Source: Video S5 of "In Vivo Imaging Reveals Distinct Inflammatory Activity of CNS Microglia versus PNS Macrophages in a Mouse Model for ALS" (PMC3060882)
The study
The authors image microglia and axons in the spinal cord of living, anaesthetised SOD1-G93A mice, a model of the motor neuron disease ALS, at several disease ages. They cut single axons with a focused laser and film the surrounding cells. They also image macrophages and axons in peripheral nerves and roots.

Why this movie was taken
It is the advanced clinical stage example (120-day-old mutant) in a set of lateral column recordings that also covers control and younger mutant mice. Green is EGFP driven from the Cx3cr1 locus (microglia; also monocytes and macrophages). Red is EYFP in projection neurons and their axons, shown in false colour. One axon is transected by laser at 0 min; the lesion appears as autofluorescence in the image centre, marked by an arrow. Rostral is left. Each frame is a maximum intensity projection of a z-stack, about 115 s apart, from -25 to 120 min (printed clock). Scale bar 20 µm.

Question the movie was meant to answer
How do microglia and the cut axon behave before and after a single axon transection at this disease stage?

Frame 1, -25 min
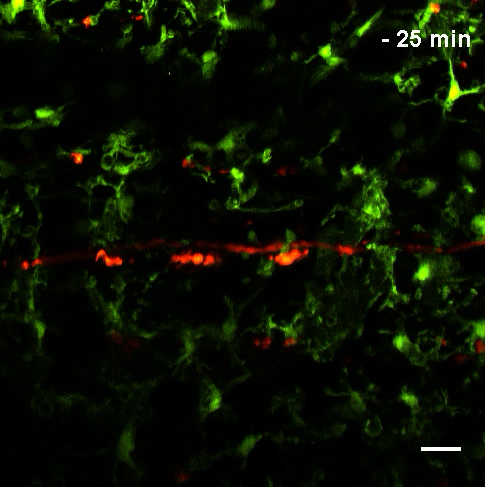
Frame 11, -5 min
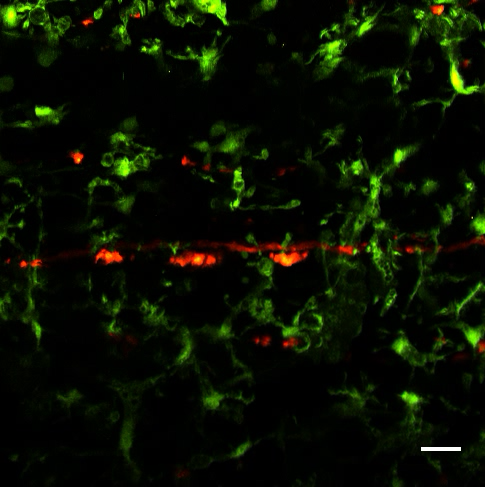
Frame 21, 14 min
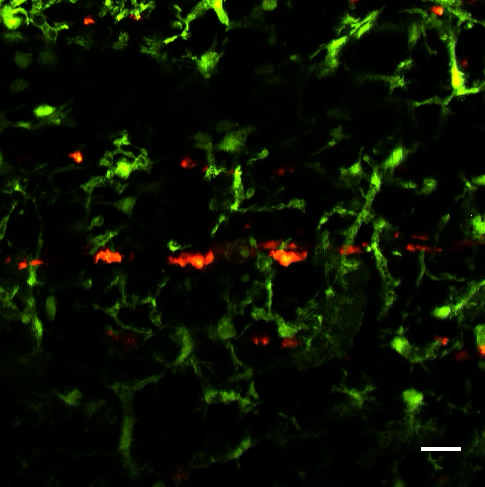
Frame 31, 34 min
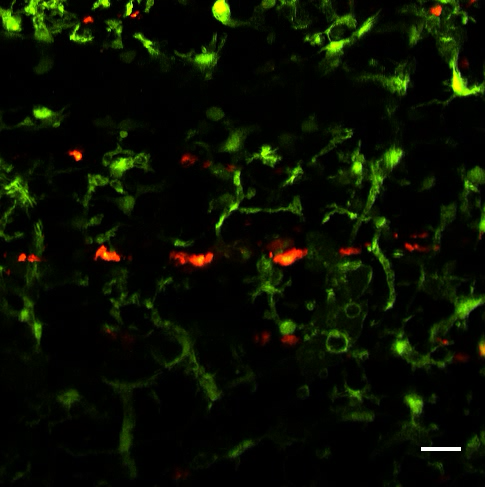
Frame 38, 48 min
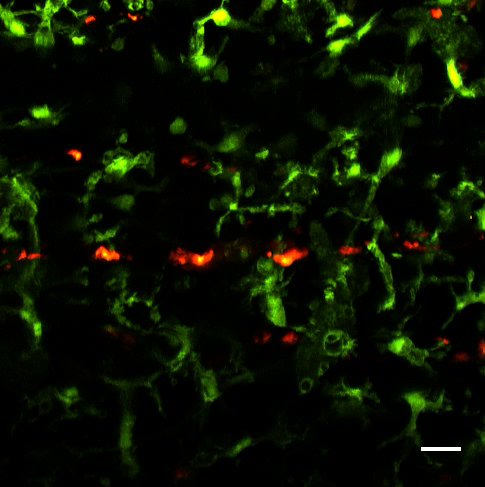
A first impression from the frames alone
Rows of vacuole-like compartments disappear from two neighbouring EGFP structures within about 40 min. Before the cut and up to about 12 min, both structures contain single-file, EGFP-excluding compartments of a few µm each, like a string of beads. By 24-34 min the rings are much less distinct, and by 44-49 min both are smooth, narrow processes. The change is gradual and occurs in two structures at nearly the same time. It suggests that the vacuolated state of late-stage cells may be reversible, through emptying, fusion or transport of phagosomes or macropinosomes. It spans the cut, so a damage trigger, prolonged laser exposure or ongoing turnover are all possible. Wrapped small fibres seen in cross-section are another explanation.

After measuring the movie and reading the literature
Bubble rows fade from one microglial process
In the spinal cord of a late-stage ALS mouse, a row of dark micrometre-sized compartments in one microglial process thinned out and was almost gone within about 35 minutes after a laser cut, although part of the final loss coincides with a jump in the recording.

Tests that would settle this cannot be run here: z-slices, a lumen or membrane marker, and the same kind of row filmed without a cut. The claim is therefore limited to one process in one movie.

Microglia at this disease stage are ameboid and engulf tissue continually. In the lower process, three to five dark lumina ringed by EGFP lie in single file at about frames 9-20. Counts hold near 5 per frame, then fall to 4.0, 2.8 and, after frame 30, about 0.6. There is no decline before the cut (frames 1-12, p 0.14), but there is one between the cut and the later jump (frames 13-29, rho -0.55, p 0.02). The lumina get shallower and the process narrows.

Several measurements limit this. The last fall to zero coincides with a discontinuity at frames 30-31 in brightness, position and image correlation. Sharpness drops through the movie, and blurring plus dimming early frames removes up to about half of their lumina. A few pits return near frames 70-75, around another jump. Against a purely optical account, field-wide counts do not fall and an adjacent foamy structure gains rings.

The upper column does not match the first report. It condenses from a mesh by 8-16 min, regains holes at frames 26-28, and is near zero only at frames 39-47. Its condensation was already under way before the cut. Thus 1 of the 2 structures shows gradual row loss.

In the uncut 120-day movie S6, single rings shrink: 8 of 29 tracks shrink, 1 grows and 20 show no clear trend; 23 end before the movie ends. Two rings fall from 90 to 28 and 52 to 7 pixels. Single-ring turnover therefore needs no cut. Row loss was seen in 0 of 5 movies opened, four of them only sampled. A role for the cut in the lower process is not excluded.

One lumen stayed at the same place in 13 of 15 frames against 7.7 expected (p 0.0005); the other sites are less convincing. This speaks against transport for that lumen only, and would also fit something anchored outside.

The best reading is ordinary vacuole turnover with process remodelling, at about 50%, with focus as the strongest rival. The source paper counts engulfments; Figs 1 and 2 and the passages read do not follow their fate. Phagosomes and cups in spinal microglia are known from slices, and macropinosome shrinkage from cultured macrophages. What remains new is a single in vivo example, with modest interest.

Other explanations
1) Focus/projection: with steps of 1.5-2.4 µm and a maximum projection, a bright slice can cover a 2-3 µm lumen. Fits the 30/31 step, falling sharpness and late return; does not by itself fit rising rings next door. About 25% as main cause. 2) Gaps in a folded lamella or mesh closing as it bundles: about 15% lower, about 60% upper. 3) Wrapped small fibres in cross-section: EYFP axons run in plane so their wraps would be seen edge-on, and no red fill was seen by eye; but one clearly fixed lumen fits an external anchor. About 5-10%. 4) Trigger by the cut: cannot be excluded for the lower process, since its decline is seen only after the cut; upper condensation was under way before it, and S6 turnover needs no cut. One event, so timing proves nothing. 5) Light exposure: not testable. 6) Transport to soma: one lumen is fixed, against transport there; not excluded for the others. Rivals 4-6 are causes or routes and overlap with the others. Figures are judgement.

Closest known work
Nearest: PMC7250868 (opened, passages): CX3CR1-GFP spinal microglia in slices form and retract phagocytic cups, contain phagosomes, and a phagosome moves along a process; differs: ex vivo, axotomy, no row thinning. PMC3060882 (source, opened): same tissue and stage, engulfment rate counted, passages read do not follow the compartments. PMC9203271 (opened, passages): cultured macrophage macropinosomes shrink to about 20% volume from 5 to 15 min after M-CSF; differs: culture, dextran-defined. PMC9674339 (opened, passages): zebrafish phagosomes form at branch tips and travel to the soma; here one lumen stayed put. PMC3428282 (opened, passages): same group and model, nothing on vacuoles in those read. PMC9630563: abstract only. Left as new: one row in one process thinning in vivo, with one lumen at a fixed site.

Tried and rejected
My first draft said loss began before or around the cut; the lower count shows no pre-cut decline, so this was dropped. It also said several lumina were stationary; only one site is clearly supported against a permutation control. Midline/edge ratio did not separate early from late. Blur as the sole cause: not sufficient alone at full brightness, but with dimming it takes about half of the early count. Hole density across movies is uncalibrated and the S9 scale-bar reading failed; not used. Automatic S5 tracks (17 of 50 shrink, 6 grow) include mesh gaps and three jumps, so they are not used as vacuole fates.

